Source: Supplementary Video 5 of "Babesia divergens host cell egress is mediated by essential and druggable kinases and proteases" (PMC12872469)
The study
The authors grow B. divergens, a single-celled tick-borne parasite, in human red blood cells. They use gene knockdown, drugs and live imaging to study how parasites leave one red cell (egress) and enter another (invasion).

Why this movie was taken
To examine parasites depleted of the aspartyl protease ASP2. The ASP2 gene carries an HA tag with inducible knockdown elements (destabilization domain and glmS); knockdown is induced by removing Shield-1 and adding 1 mM glucosamine, and imaging is 18-24 h later. 500 µM 8-Br-cGMP, a cell-permeable cGMP analogue used to trigger egress, is added just before imaging. Single panel, greyscale transmitted light, no fluorescent marker mentioned for this movie; 60x oil lens, 37 °C. The methods give 4 frames per second; the printed clock, read as min:s, runs from 00:00 to 00:42. No scale bar is visible. The field shifts between the first and last frames.

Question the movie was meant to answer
How do parasites with reduced ASP2 behave after 8-Br-cGMP is added, in relation to their host red cell and to the neighbouring red cells?

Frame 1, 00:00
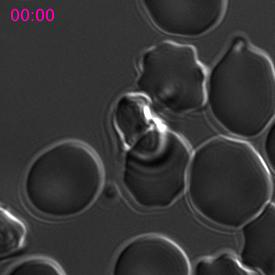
Babesia divergens lives and divides inside human red cells, free in the cytoplasm once its entry vacuole is gone, so leaving means breaching the red cell membrane and its spectrin skeleton. In apicomplexans generally, rising cGMP activates protein kinase G, which drives calcium release, microneme secretion and motility. The parasite then escapes, attaches to a new red cell, reorients its apical end and pushes in through a tight junction. 8-Br-cGMP enters this pathway near the top. Related aspartyl proteases in Plasmodium and Toxoplasma process secreted egress and invasion proteins, so depleting ASP2 could leave the signal intact but the effectors immature. The movie can separate failure to exit from failure to enter after exit.

At the start, the centre of activity is a small, angular, highly refractile body pressed against a red cell, whose near side shows a curved optical boundary and fringes, probably from membrane deformation or overlapping curved surfaces. This body is probably an infected host or parasites at its edge; without a marker, a single frame cannot say whether they are inside or already free. The crenated red cell beside it has a focal bump that could be a parasite or a membrane fold. Most other neighbours remain smooth and dark, consistent with retained haemoglobin, and no completed invasion can be established yet.

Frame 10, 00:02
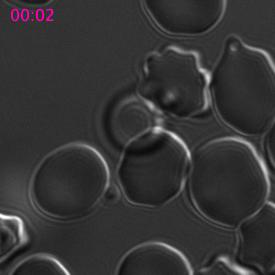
The refractile body behaves as a red cell losing its integrity, probably the infected host. It stays angular and pinned to its neighbour for over a second. Then, within about half a second, it snaps into a smooth sphere, and its outline and interior fade toward the background while nearby cells stay dark. This fits the membrane skeleton letting go and water entering, followed by haemoglobin escaping through a breach to leave a ghost. A slight focus shift may add to the fading but would not round one cell.

The adjoining red cell loses its curved fringes and regains a rounder edge, so it was probably being indented or overlapped rather than invaded. Small refractile material remains where the ghost meets its two neighbours and may be parasites, though none is seen crossing the membrane.

If this is egress, ASP2 depletion has not prevented host rupture here. Residual ASP2 or mechanical lysis remains possible, and release and invasion are still unproven.

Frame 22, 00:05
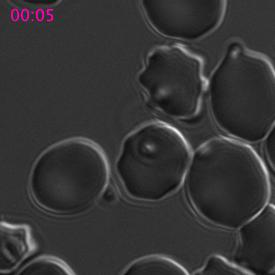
A probably freed parasite now moves across the red cell that touched the ruptured host. A refractile focus forms on this cell's rim, next to the ghost's former contact point, within a second of the lysis. It lingers there, then leaves the edge and crosses about a quarter of the cell's width in the last half second, ringed by a halo. Directed movement that changes course suggests gliding, powered in apicomplexans by actomyosin pulling on surface adhesins, and the halo is probably a membrane dimple beneath the parasite. This makes active egress likelier than mechanical lysis, though the exit itself was not seen.

The old host meanwhile fades almost to background, as expected once haemoglobin has escaped. The contacted cell's outline becomes more scalloped, and its neighbour gains a faint spot near their contact, possibly a second parasite. Transmitted light cannot tell whether the focus lies on, under or inside the cell, so invasion is unproven. If it is a parasite, ASP2 depletion has left it motile and able to engage a new cell.

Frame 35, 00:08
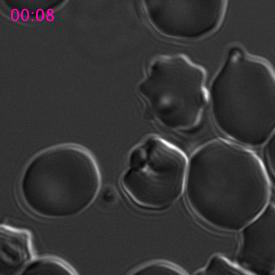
The parasite now appears to grip the contacted red cell and wrench its membrane, a step beyond gliding. The moving focus first breaks into smaller spots. Then, within about half a second, the cell buckles into deep folds converging on that site, with a notched near edge. The folds persist for about two seconds while shifting and drawing together, and by 00:08 a small rounded body seems to sit in a pocket beside the notch. Free B. divergens merozoites are known to cause such deep depressions, although many that do so never get in [PMC6148197]. The force is probably the parasite's actomyosin motor pulling on secreted adhesins. If so, ASP2 depletion has left enough secretion and motor force to deform a host.

No entry through a junction is visible. A parasite already inside, activated by 8-Br-cGMP, could also distort the cell. The cell stays dark, so it has not lysed. The neighbour's faint spot disappears, and a refractile body then sits in the adjacent gap for about two seconds without indenting either cell, probably a second parasite.

From about 00:06 a faint, rounded outline with no haemoglobin contrast drifts in beside the uppermost cell, well away from the first ghost. It is probably the ghost of another red cell, so lysis here is not limited to the one host I followed.

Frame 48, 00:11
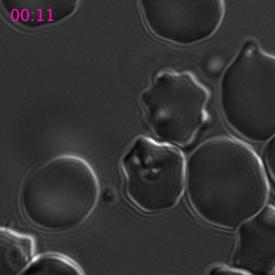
Freed parasites now probably behave in two ways: some keep searching while others stay engaged with a host. The small haloed body that waited in the gap crosses the large neighbouring red cell in under two seconds, reaching its far rim without folding it. Another body passes over the uppermost cell and into the open space beside the crenated one. Both move at roughly 3–4 µm per second, taking a red cell as about 8 µm wide, in a similar direction and much faster than the drifting red cells. That fits gliding with weak, transient contact, since free B. divergens merozoites average about 3 µm per second [PMC6148197], though flow could contribute to their motion.

The second ghost drifts in between the uppermost and crenated cells as the other body crosses that uppermost cell. That body may have come from it, but no release is seen.

The contacted cell, by contrast, loses its deep converging cleft over about two seconds, leaving several compact spots near the same edge. In Plasmodium, hosts relax as invasion proceeds, but failed attachment also releases the membrane. The cell remains dark, so it is intact, but whether the spots are inside or on top is unresolved.

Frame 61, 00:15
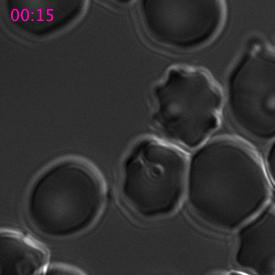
The two kinds of behaviour persist: one parasite is still searching while another stays engaged with the dark, contacted red cell. There, the scattered spots draw into one compact refractile body by 00:14, still joined by a thin line to the indented edge. This could be a parasite with a membrane fold or tether leading to its attachment or entry site, or two bodies still connected. The ring seen at 00:15 is largely a focus change, so it does not show a newly formed vacuole or sealed entry. The host outline has become smoother since the deep folding, which would fit either progress inward or weakening grip.

The blurred body from the open space crosses onto the large peaked cell at roughly 2 µm per second without indenting its rim. It is probably passing above or below that cell, by gliding or drift, with no firm attachment.

The crenated cell keeps its spikes and edge bump throughout, and no further cell lyses.

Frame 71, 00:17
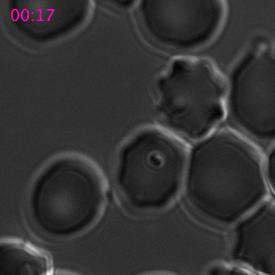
The parasite on the contacted red cell loses its visible link to the host edge, and the host relaxes. The thin line and edge indentation persist until about 00:16, then vanish together within a quarter of a second. Other cells keep the same focus across that step, so this is a real release of the membrane. What remains is one compact, haloed body well inside a smoother, rounder outline, and it barely moves relative to the cell.

Two readings fit. The parasite may have sunk into the host and its entry neck closed or collapsed; in B. divergens an internalised parasite becomes round and immobile, and the host regains its shape within seconds [PMC6148197]. Or it may have let go of a fold and be resting on the surface. In the study's companion movie of 8-Br-cGMP alone, a contacted cell passes through about four seconds of folding to a similar compact, still body, so this parasite has so far followed that course, though its visible folding lasted longer. About ten seconds have passed since the strong folding began, quick beside the half minute or so that B. divergens usually takes to internalise [PMC6148197]. No sealing is resolved. The host stays dark, so it has not lysed.

The blurred body over the peaked cell leaves view almost at once, without deforming its host, further evidence against firm attachment.

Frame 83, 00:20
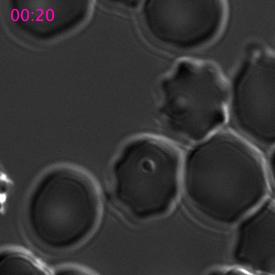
The parasite on the contacted red cell has stopped travelling, while its host begins to crenate. For three seconds the compact body keeps nearly the same place within the cell, moving with it as the host shifts slightly away from the crenated neighbour. No fold or link to the rim reappears, which favours entry over a parasite still gliding on the surface, although one attached and stationary on top remains possible. Its change from a dark centre with a halo to a small ring is probably focus.

The host's outline, smoother at 00:17, gradually gains shallow scallops, clearest on the side facing away from the large neighbour. In Plasmodium, red cells often become echinocytes soon after invasion, probably through calcium or ion disturbance, so this may be an early form of that response. Since this cell also scalloped at first contact, crenation alone does not prove entry. It stays dark and unlysed.

A knobbly, highly refractile body drifts into view beyond the smooth isolated cell; whether it is infected is unclear.

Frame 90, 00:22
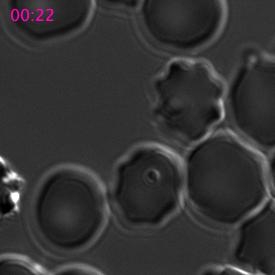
The parasite remains stationary relative to its probable new host, whose crenation spreads around more of the rim. The red cell shifts by roughly a tenth of its width, and the compact body travels with it, keeping nearly the same off-centre position without pulling on the edge. That fits an enclosed parasite whose gliding motor has stopped engaging a surface, though firm attachment on top would look much the same.

The host's shallow scallops become more regular and angular over two seconds, while the smooth cell drifting up against it stays round. The shape change is therefore specific to the parasitised cell rather than shared by all its neighbours, probably reflecting a local ion or membrane disturbance. The older crenated cell shows that other causes exist here. The host stays dark, so its membrane still holds haemoglobin.

The knobbly refractile body drifts further in without rupturing or visibly releasing parasites, and its infection status remains unknown.

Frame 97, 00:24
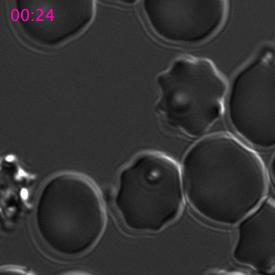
The probable new host stays intact while its crenation persists, consistent with a continuing membrane disturbance. Its scallops remain clear over these two seconds and its interior stays dark, whereas the smooth neighbour stays rounded.

The parasite remains compact, with no fold or tether reappearing. It ends slightly nearer the rim facing the older crenated cell, so my description of it as fixed within the host needs loosening: the host may have tilted, the parasite may have shifted inside it, or it may still be creeping on the surface. Its change from a ring to a bright centre comes with an abrupt focus shift, so it does not mark a developmental step.

The same focus shift brings the older crenated cell's focal bump back into clear view as a rounded spot. It has been there since 00:00, so it is a lasting feature, a parasite or a spicule seen end-on, and not a new arrival. The peaked cell keeps a refractile knob at its tip, and the tip shifts sideways, perhaps through cell rotation or pulling by an attached parasite. No new rupture or entry occurs.

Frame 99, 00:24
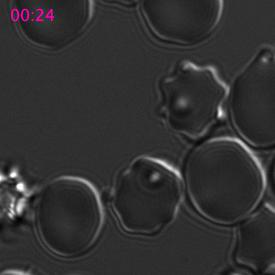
The parasite and its probable new host do not visibly change state over this half second, so nothing here suggests renewed gliding or release. The compact body keeps its off-centre place to within the uncertainty of a focus shift that alters every cell's rim at once. The host stays scalloped and dark, with its haemoglobin retained, and no fold or tether returns. An enclosed parasite and one resting on the surface would still look alike.

The rounded spot in the older crenated cell persists through the refocusing, so it is a real structure, though it could still be either a spicule or a parasite. A small dark body also stays in the gap between the parasitised cell and its smooth neighbour. It may be another released parasite, but it neither moves into nor dents either cell. The knobbly body lies close to the smooth cell, which remains round and intact, with no sign of attack.

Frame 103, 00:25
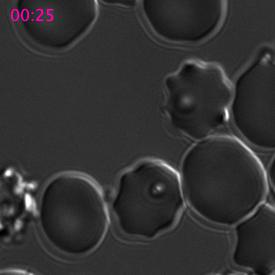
The parasite on the crenating red cell still shows no renewed engagement with the host surface: it stays compact, and no fold or tether forms. It sits a little farther inside the rim than a second ago, by roughly a tenth of the cell's width, as focus changes across the field. Its earlier approach to the rim has thus largely reversed, so tilt or focus explains that shift better than the surface creeping I considered. Enclosure remains likely but unproven. The host's scallops persist and its interior stays dark, so haemoglobin is retained.

The knobbly body shifts its bright projections beside the smooth red cell, one lengthening toward it within a quarter second. It could be a distorted infected cell with active parasites, or a clump rotating as it drifts. No parasite separates from it, and the smooth cell neither dents nor crenates, even while touching the parasitised cell, so proximity alone does not spread the shape change here.

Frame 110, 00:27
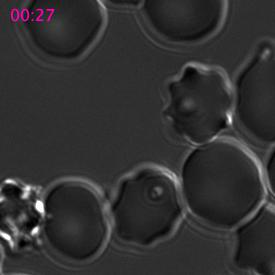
The knobbly body now touches the smooth red cell, and something small appears at the contact that could be a parasite starting to engage it. The body closes the remaining gap over about a second. A tiny spot then appears at the smooth cell's near rim, stays for roughly the last second and ends slightly inside the edge. The rim flattens a little there, but no deep fold forms and the cell stays dark, so any engagement is far weaker than the earlier wrenching. A spicule from the knobbly body pressing on or overlapping the cell would look similar, and no parasite separates from the body. Because the body drifted in gradually, passive contact explains the approach as well as parasite motility does.

The probable newly invaded cell remains scalloped and unlysed, its compact parasite still off-centre without a tether. The ring around that parasite sharpens as focus shifts across the field, so it does not establish a vacuole or sealed entry.

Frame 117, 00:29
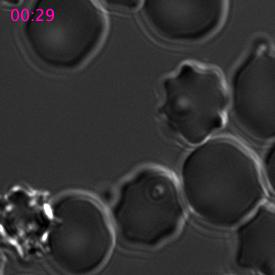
The knobbly body is probably pushing or sliding against the smooth red cell rather than delivering a parasite into it. The smooth cell stays put for the first half second, then shifts by nearly a fifth of its own width over the next second. The knobbly body follows part of the way, so the two slide past each other by only about a tenth. The tiny spot at their contact stays beside the body's brightest facet and now looks like a short point overlapping the cell. Because it follows the knobbly body and not the smooth cell, it is more likely a spicule than the parasite beginning to engage that I suggested earlier. The smooth cell remains round and dark, with no fold or crenation.

As the smooth cell slides away, the small dark body in the gap becomes more exposed and stays beside the scalloped, parasitised cell. This suggests weak attachment there, perhaps by another released parasite, though it could be debris or a membrane bleb. The compact parasite within that cell's outline keeps its place, and its host stays intact, so probable entry is neither strengthened nor reversed.

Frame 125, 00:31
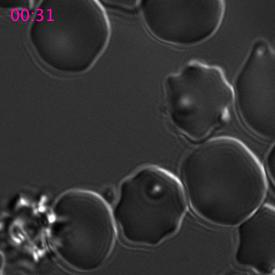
The system holds steady through most of this interval, with no new rupture, wrenching or entry. The smooth red cell stays pressed against the knobbly body, and the short point at their contact keeps its place beside the brightest facet. Around 00:30 this point appears to lengthen into several streaks over the smooth cell's edge, but every cell's rim sharpens in the same step, so this is probably the spicules seen at another focus rather than parasites pushing in. The smooth cell stays dark and unfolded, slightly oval along the contact, as passive pressing would produce.

The probable new host remains scalloped and unlysed about ten seconds after its crenation began, and its compact parasite still sits off-centre with no tether. The small body in the gap now looks rounded with a faint rim, more like a parasite or membrane vesicle than shapeless debris, yet it dents neither neighbour. If it is a parasite, it has not progressed beyond weak attachment.

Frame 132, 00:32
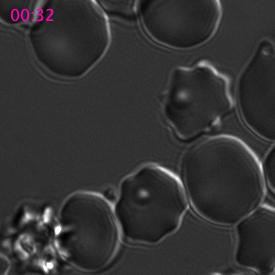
The parasite in the probable new host moves again: it stays near its place for most of the second, with one small excursion and return, then shifts about a fifth of the cell's width toward the interior in a single quarter second. The host's scalloped rim stays put and the focus holds steady, so neither whole-cell drift nor refocusing explains this. I gave too much weight to its stillness as evidence of enclosure. It could still be sliding over the surface, be moving in a membrane pocket that has not sealed, or be inside and pushed by its own movement. No fold or tether forms, and the host stays dark and unlysed.

The older crenated cell turns as a unit in the last half second. Its edge bump, interior spot and spikes rotate together, so the spot is fixed to the cell, as a spicule or a firmly held or internal parasite would be.

The knobbly body slides along the smooth cell with its point beside the same facet, further supporting a spicule. The small gap body makes no progress.

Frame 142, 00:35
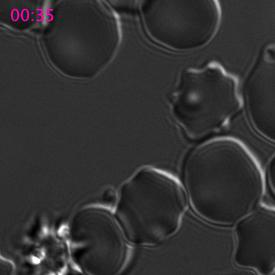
The parasite is now travelling around the red cell I thought it had probably entered, so it is not held in a sealed, quiet position. From its off-centre position it reaches the rim facing the smooth cell within about a second. It then curves along that side and crosses to the far lower part of the cell, reversing briefly on the way. This arc covers about a cell width in under three seconds, roughly 3 µm per second along its path, the usual speed of a free B. divergens merozoite [PMC6148197], while the host's scallops do not turn with it. At the end it blurs to a faint patch, probably by changing height on the curved surface.

Gliding on the surface is the simplest reading. The parasite may have been outside throughout, or it may have sunk into a pocket that never sealed and since come out. In Plasmodium, merozoites whose entry pore fails to reseal can keep swirling and be ejected after the host has crenated [PMC7644091]. On either reading it is still motile about 30 seconds after first contact without secure entry. That would fit ASP2 loss impairing a late invasion step, but one parasite without a control cannot show it.

The host stays dark, and a curved band appears along its border with the smooth cell, probably where the two cells press together and begin to overlap. The small gap body makes no progress.

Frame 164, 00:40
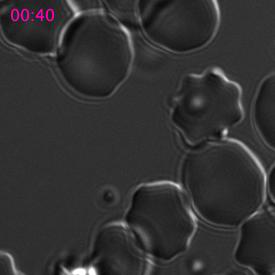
The tracked parasite leaves the red cell, so its invasion has failed. It moves from the far lower part of the cell to the side facing the large neighbour, works there for nearly two seconds, bulging past the rim, then slips off the lower edge by 00:39. By 00:40 it lies in open medium. The host stays dark and scalloped, with no rupture or ghost, so it was not released by host lysis, and completed, sealed entry is no longer tenable. Whether it was on the surface throughout or was expelled from an unsealed pocket cannot be decided. The long pause, the host's crenation and then renewed movement and loss resemble resealing failures in Plasmodium, where the ejected merozoite also leaves an unlysed cell [PMC7644091].

Over about 35 seconds this ASP2-depleted parasite probably attached, deformed the membrane, stalled and detached. That fits a defect between attachment and sealed entry, although normal B. divergens merozoites often fail too [PMC6148197].

The crenation outlasts contact, so it does not require a parasite that stays inside.

The small gap body also separates as both cells drift away, arguing against the attachment I suggested. Another small body crosses an upper red cell in about two seconds without folding it and emerges, blurred, in the space beyond by 00:40, again only transient contact.

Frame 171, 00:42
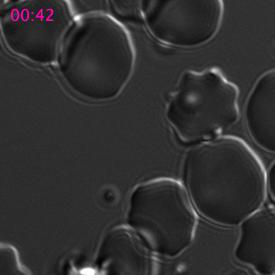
The released parasite stays close to the red cell it left but does not engage it again. It swings toward the cell's lower margin within about half a second, then slides away beneath it, making no fold or lasting attachment. That could be weak motility or simply drift. In Plasmodium, ejected merozoites likewise make no second invasion attempt within the recordings [PMC7644091]. The abandoned cell keeps its haemoglobin and its outline becomes somewhat smoother, perhaps as the membrane disturbance begins to recede, though focus and rotation could contribute. The former gap body hardly moves in the medium, so it shows no active searching.

The blurred body that crossed one upper red cell drifts slowly through the space beside it for over a second and reaches the rim of the next only at the end, too late to tell contact from overlap. The older crenated cell's bright knob travels with that cell while the large neighbour stays unindented, so it is not invading there.

Overall, the movie shows host lysis, probable parasite release, motility and strong host deformation, but no lasting invasion. This suggests that ASP2 matters between attachment and sealed entry; untreated controls and counts of many parasites are needed.

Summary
*B. divergens* must rupture its red cell, then grip, deform and penetrate another. 8-Br-cGMP should activate protein kinase G, and with it secretion and motility. A probable infected red cell, angular at 00:00, rounded and lost its haemoglobin by 00:02, consistent with egress; a second, already formed ghost drifted in from 00:06. By 00:05 a probable parasite was crossing the adjoining cell, which folded deeply from 00:06. The folds relaxed by 00:11, leaving a compact body joined to the rim by a thin line at 00:15. The line vanished abruptly just after 00:16 and the cell crenated from about 00:20. I first read this as probable entry. However, the body stayed almost in place until about 00:32, then travelled around the cell at roughly 3 µm per second and left it by about 00:39, while the cell stayed dark and unlysed. It had either remained on the surface or sunk into a pocket that never sealed. Other small bodies crossed red cells briefly without folding them. By 00:42 no lasting invasion was seen.

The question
The movie answers partly. After 8-Br-cGMP, ASP2-depleted parasites probably still leave their host (lysis, 00:00–00:02), though release itself was not resolved. The followed parasite probably attached to a neighbouring red cell and deformed it strongly (00:05–00:15), stayed on or in it (00:24, 00:31) and left without lasting entry (00:35–00:40). At 00:42 that cell is intact, with no body visible inside it. This suggests a block after attachment and deformation, at junction formation, penetration or sealing. In the study's movie of 8-Br-cGMP alone, a parasite passes through similar folding to a still, compact body that remains until that movie ends, about 20 seconds later. The difference here is therefore the failure to stay, not the failure to attach. It is one well-followed parasite, without a marker or a knockdown measurement in the movie. Many normal *B. divergens* merozoites also deform cells and fail [PMC6148197]; residual ASP2 or abnormal timing of forced egress matter too.

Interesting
1. The contacted cell crenated without lasting entry. In Plasmodium, red cells crenate even when entry is blocked, suggesting that the merozoite has already breached or disturbed the membrane [PMC7644091], so this parasite may have done so before failing. Confidence is low to moderate, as the cell scalloped at first contact and another was crenated from the start. Calcium dye in red cells and a rhoptry secretion marker would test it.

2. The parasite paused for about 16 seconds, then moved again and left. In Plasmodium, merozoites whose entry pore does not reseal can be ejected after crenation, sometimes swirling first [PMC7644091]. That matches this order, but a stalled surface attachment would look the same. I am sure of the pause and movement, not the cause. A membrane dye to show whether a pocket forms and seals, a junction marker such as RON2, and 3D imaging would test it.

3. A small dark body beside the contacted cell was already there at 00:00, before the lysis, and remained unengaged at 00:42. So it did not come from that host. It may be an earlier-released parasite that lost competence, or debris; confidence is low. DNA and viability dyes, with timed addition of fresh red cells, could distinguish these.

